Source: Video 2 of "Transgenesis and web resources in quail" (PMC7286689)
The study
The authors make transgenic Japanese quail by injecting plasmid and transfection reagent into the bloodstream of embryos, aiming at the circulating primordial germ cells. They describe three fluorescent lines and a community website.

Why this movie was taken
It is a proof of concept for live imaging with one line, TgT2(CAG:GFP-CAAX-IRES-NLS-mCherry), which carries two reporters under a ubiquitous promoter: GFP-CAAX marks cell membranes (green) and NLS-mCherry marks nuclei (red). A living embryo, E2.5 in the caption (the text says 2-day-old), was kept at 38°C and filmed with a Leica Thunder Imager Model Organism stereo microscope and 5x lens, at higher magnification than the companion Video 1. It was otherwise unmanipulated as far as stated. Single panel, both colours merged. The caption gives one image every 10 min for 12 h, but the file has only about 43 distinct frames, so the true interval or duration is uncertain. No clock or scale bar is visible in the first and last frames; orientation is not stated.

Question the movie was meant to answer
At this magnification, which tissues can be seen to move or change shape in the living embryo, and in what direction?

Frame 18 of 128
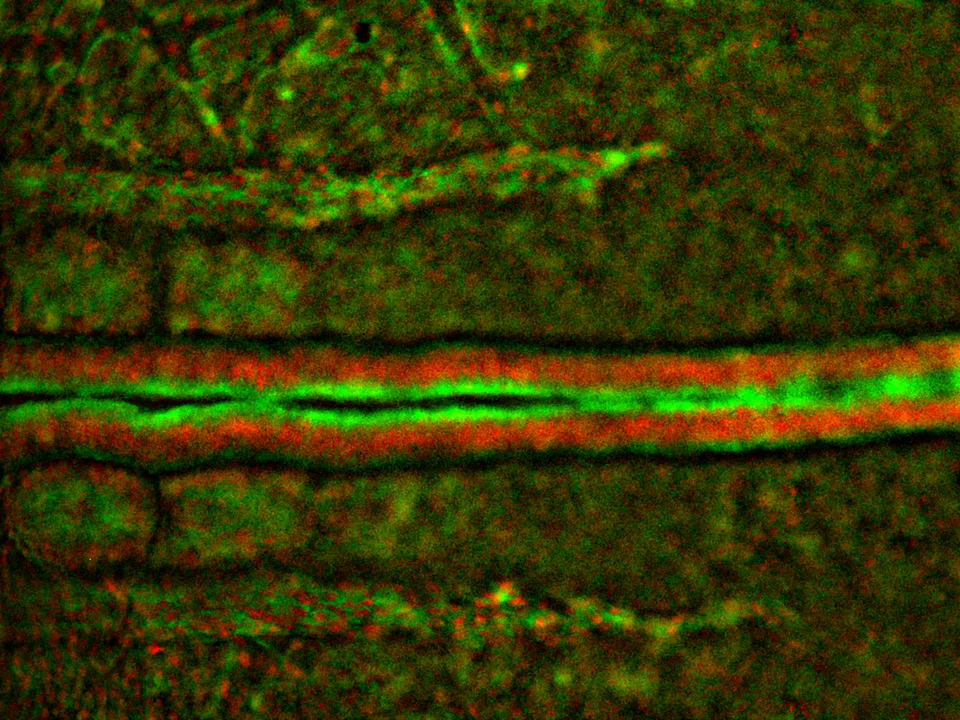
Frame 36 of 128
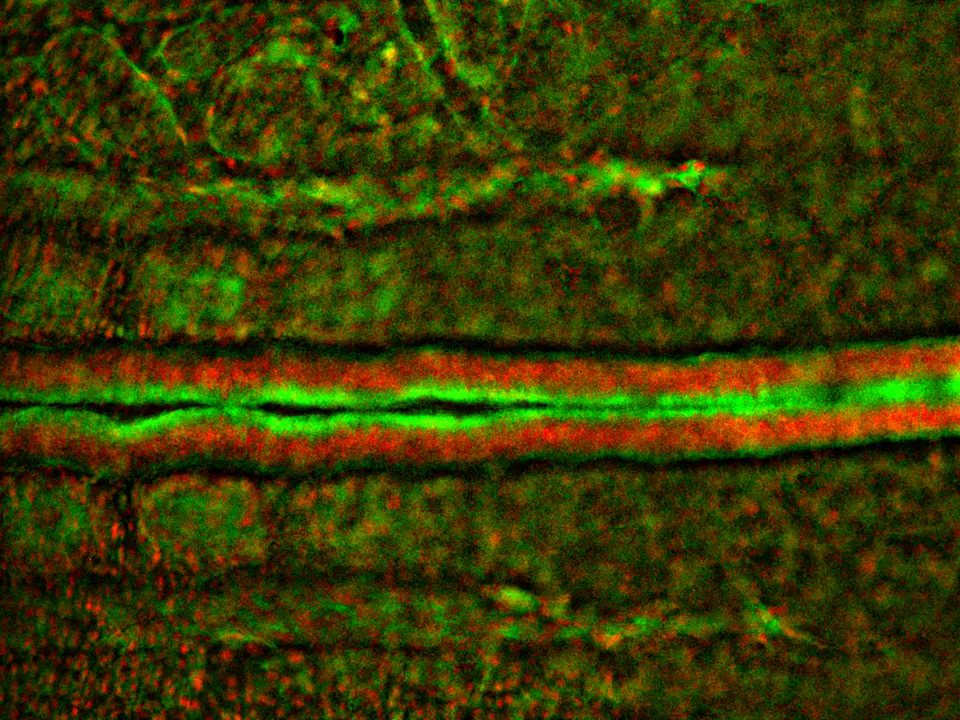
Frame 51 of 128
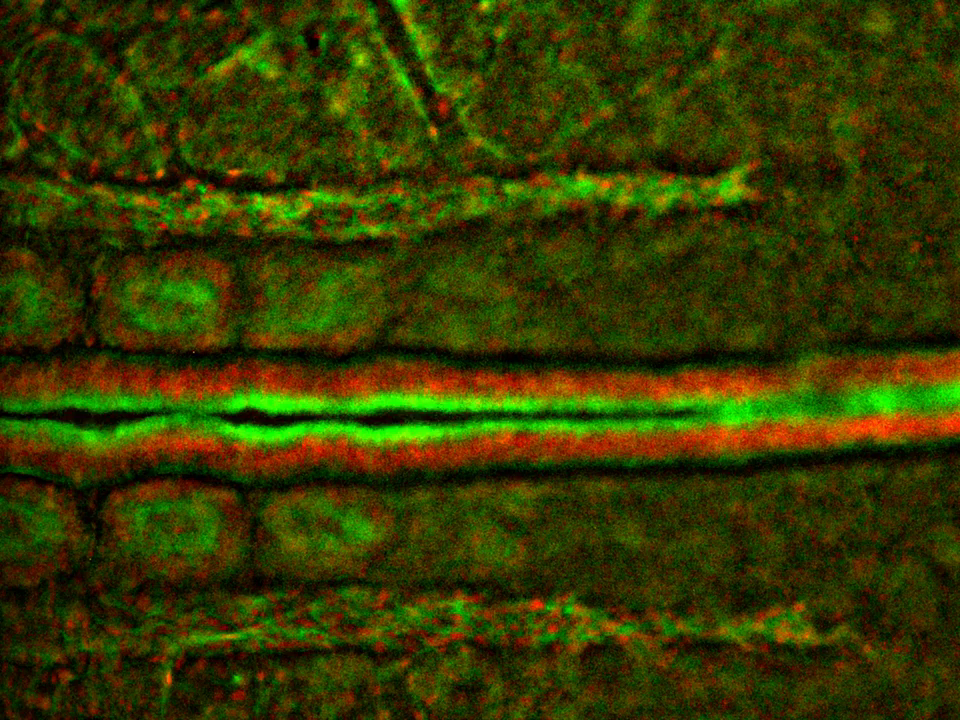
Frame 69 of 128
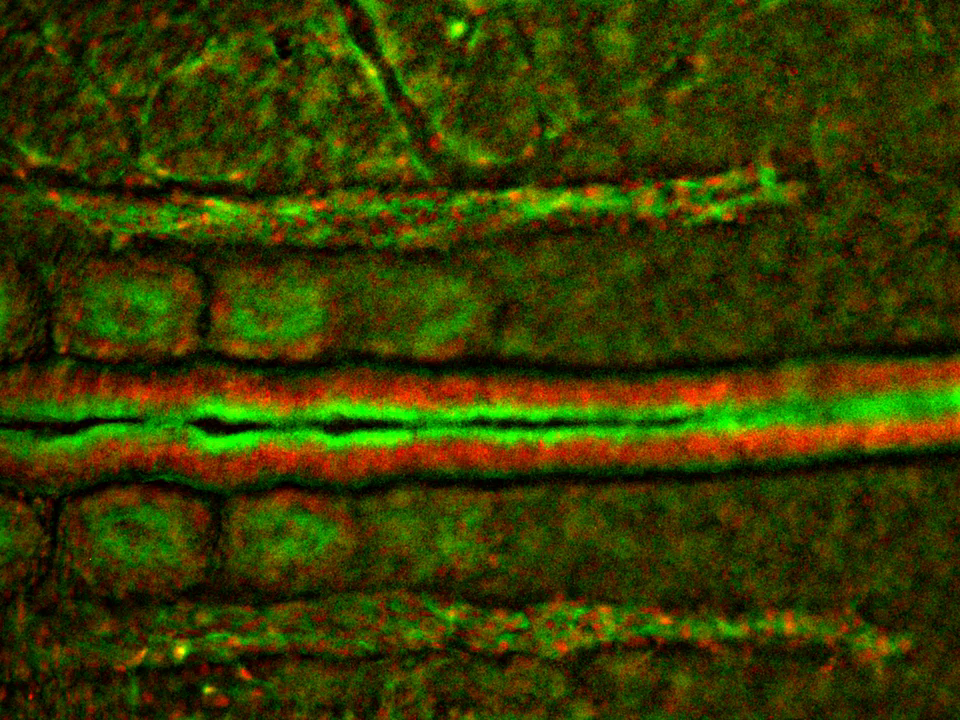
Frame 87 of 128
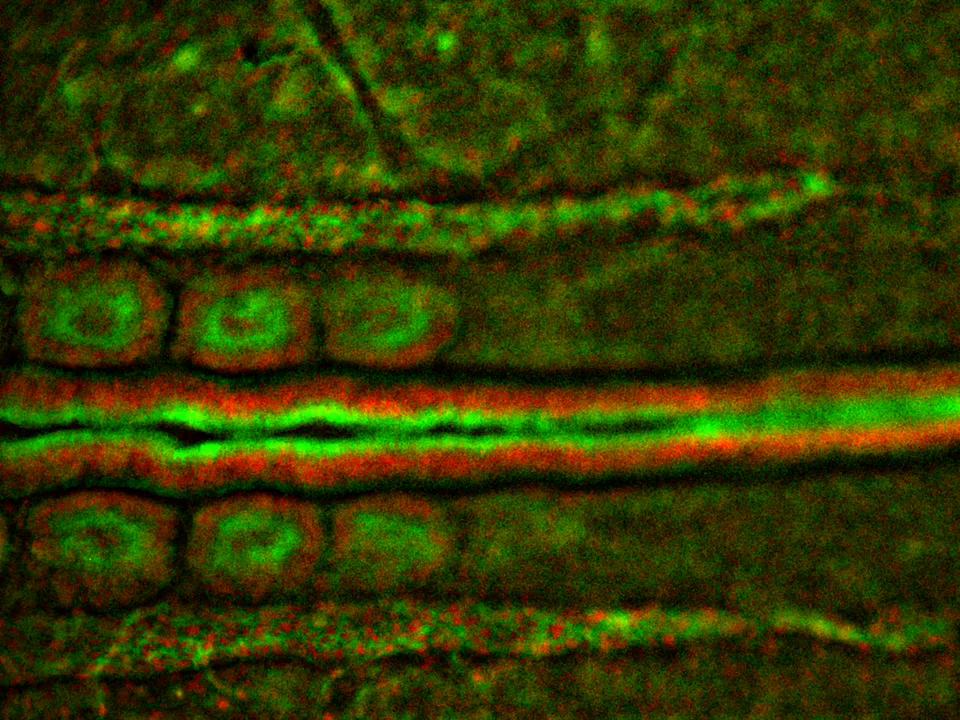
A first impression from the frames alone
The lumen pinch appears with the first membrane focus of a somite, before any open cleft. Seen: near frames 22-33 the lumen narrows opposite the third block, at about the level where a compact GFP-CAAX patch first shows in that block, while the block has no open posterior gap. The fifth block repeats this at 111-126: the apical surfaces appear to touch opposite its middle while its posterior edge is still joined. Inference: if squeezing by a rounded somite causes the pinch, it must act very early in epithelialisation. Otherwise tube and mesoderm may share an earlier cue, or the tube may shape itself. Known: somites can mechanically shape the neural tube in chick. A pinch this early would refine that idea.

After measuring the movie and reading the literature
Forming somites narrow the nearby neural tube
In one live quail embryo the neural tube and its central cavity became narrower beside the middle of all three somites followed as they formed, at about the time each somite separated; whether the cavity narrows before the gap opens could not be established.

The spinal tube of this quail embryo is narrowed beside each somite that forms in view. In 3 of 3 blocks followed, block centres were narrower than both boundaries, in outer width and in lumen, in every image once the pinch was established (25/25, 14/14, 7/7). An equivalent window in tissue that had not yet made a block gave 4/37 and 6/37. Depths were about 12-17 px for the tube and 8-10 px for the lumen. This part is seen. It comes from one embryo and one optical plane; Video 1 supports the outer-width part in 11 of 20 images.

The reader's stronger claim, that the lumen pinches before any open cleft, does not hold up as stated. Measured on each signal's own scale, lumen narrowing leads both posterior clefts in block 4 only, by 0-5 images. In block 5 it is indistinguishable from the cleft (u28-29 against u26-31), and block 3 is ambiguous. At a strict fixed threshold the lead over the upper cleft reverses in all three. The block 5 apical touch also first appears exactly at a focus change. Outer indentation is a better case: it precedes the cleft in blocks 3 and 4 and is not separable in block 5.

Nor is the pinch tied to the first membrane focus. Which comes first depends on threshold: a fixed level puts GFP first in block 4, a relative level puts outer indentation at u13-18 and GFP at u14-26. In block 5 they start together.

Cause is untested. Moulding by the compacting neighbour is the simplest account, because the dent is centred on blocks, moves with them, and is absent where no block exists. Published chick work has medial epithelialisation before the cleft, so early pushing would not be surprising. But my one local test split 1 of 2: the earlier-brightening side is indented first in block 4 and not in block 5. Bulging of the tube into gaps also contributes: lumen widens at boundaries and the block 4 centre later reopens. A shared cue is not excluded.

The source paper uses the movie for pronephric migration and does not describe tube shape in the passages read; Figure 1, its figure for this line, shows no coronal or time-lapse view. I found no open report of this timing. From memory, somite moulding of the chick spinal tube is an old idea. What may be new is modest: indentation before the posterior cleft in two blocks. Fixed-focus optical sections of several embryos, with one-sided removal of presomitic mesoderm, would decide it.

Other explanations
1. Tube bulging into the gaps rather than being squeezed at block centres. For: boundary lumen in block 3 widens from about 3 to 15+ px, and the anterior gap is already open. Against as sole cause: centre lumen also falls (13 to 5-6 px in block 3; 7-8 to 3-4 px in block 4, later recovering to 10-13). That recovery favours this rival late on. About 0.25.
2. Shared earlier cue or matrix coupling of tube and mesoderm. Fits indentation starting with or before the GFP rise in block 4. Untested. About 0.15.
3. Tube-autonomous periodic shaping. Against: no sustained modulation in block 6 territory. About 0.05.
4. Focus, deconvolution or display artefact. As full cause about 0.05: the pattern stays locked to moving blocks through refocusing. As the reason for the exact block 5 lumen onset about 0.5 (separate question).

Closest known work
Nearest opened: PMC2759537 (passages). Chick; epithelialisation starts medially in s-II/s-I, and indentations mark the coming cleft. Same: early medial change before the gap. Differs: the passages read do not measure tube or lumen shape.
PMC9919497 (passages): chick; gradual epithelialisation, medial cells elongating from 55% of PSM length. Differs likewise.
PMC7108867 (passages): zebrafish; fibronectin joins tube and paraxial mesoderm, tube width measured along the PSM. Differs: no somite-by-somite pinches in the passages read.
PMC9304555 (keyword search, no match) and PMC8431582 (keyword search): nothing relevant returned.
PMC9868421 (search abstract only): Xenopus somitic mesoderm needed for neural tube closure; a different process.
Memory only, unopened: a 1991 chick study of spinal 'myelomeres' said to be moulded by somites, a lead that would cover the central idea.
Left as possibly new: live timing of tube indentation against the posterior cleft, in one embryo.

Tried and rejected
Negative or contrary results: side-specific test 1 of 2; GFP-first order lost with relative thresholds in block 4; lumen-before-cleft order reversed at the strict fixed threshold for the upper cleft in 3 of 3 blocks, and at low relative thresholds in block 5; Video 1 fails the null in 9 of 20 images. In the main movie the segmented width/mesoderm correlation is -0.72 to -0.85, but the fixed 'unsegmented' window also ranges from +0.60 to -0.55 (it is not a clean null, as new blocks approach it), so that correlation alone is weak evidence. Half-maximum timing for block 5 in a check used a poor cleft window; a check replaces it.
Methods dropped: block placement by integrated flow, wrong by up to about 50 px early; simple edge minimum, replaced by path tracing; neural against mesodermal flow, inconclusive. Ten literature searches found no direct report.

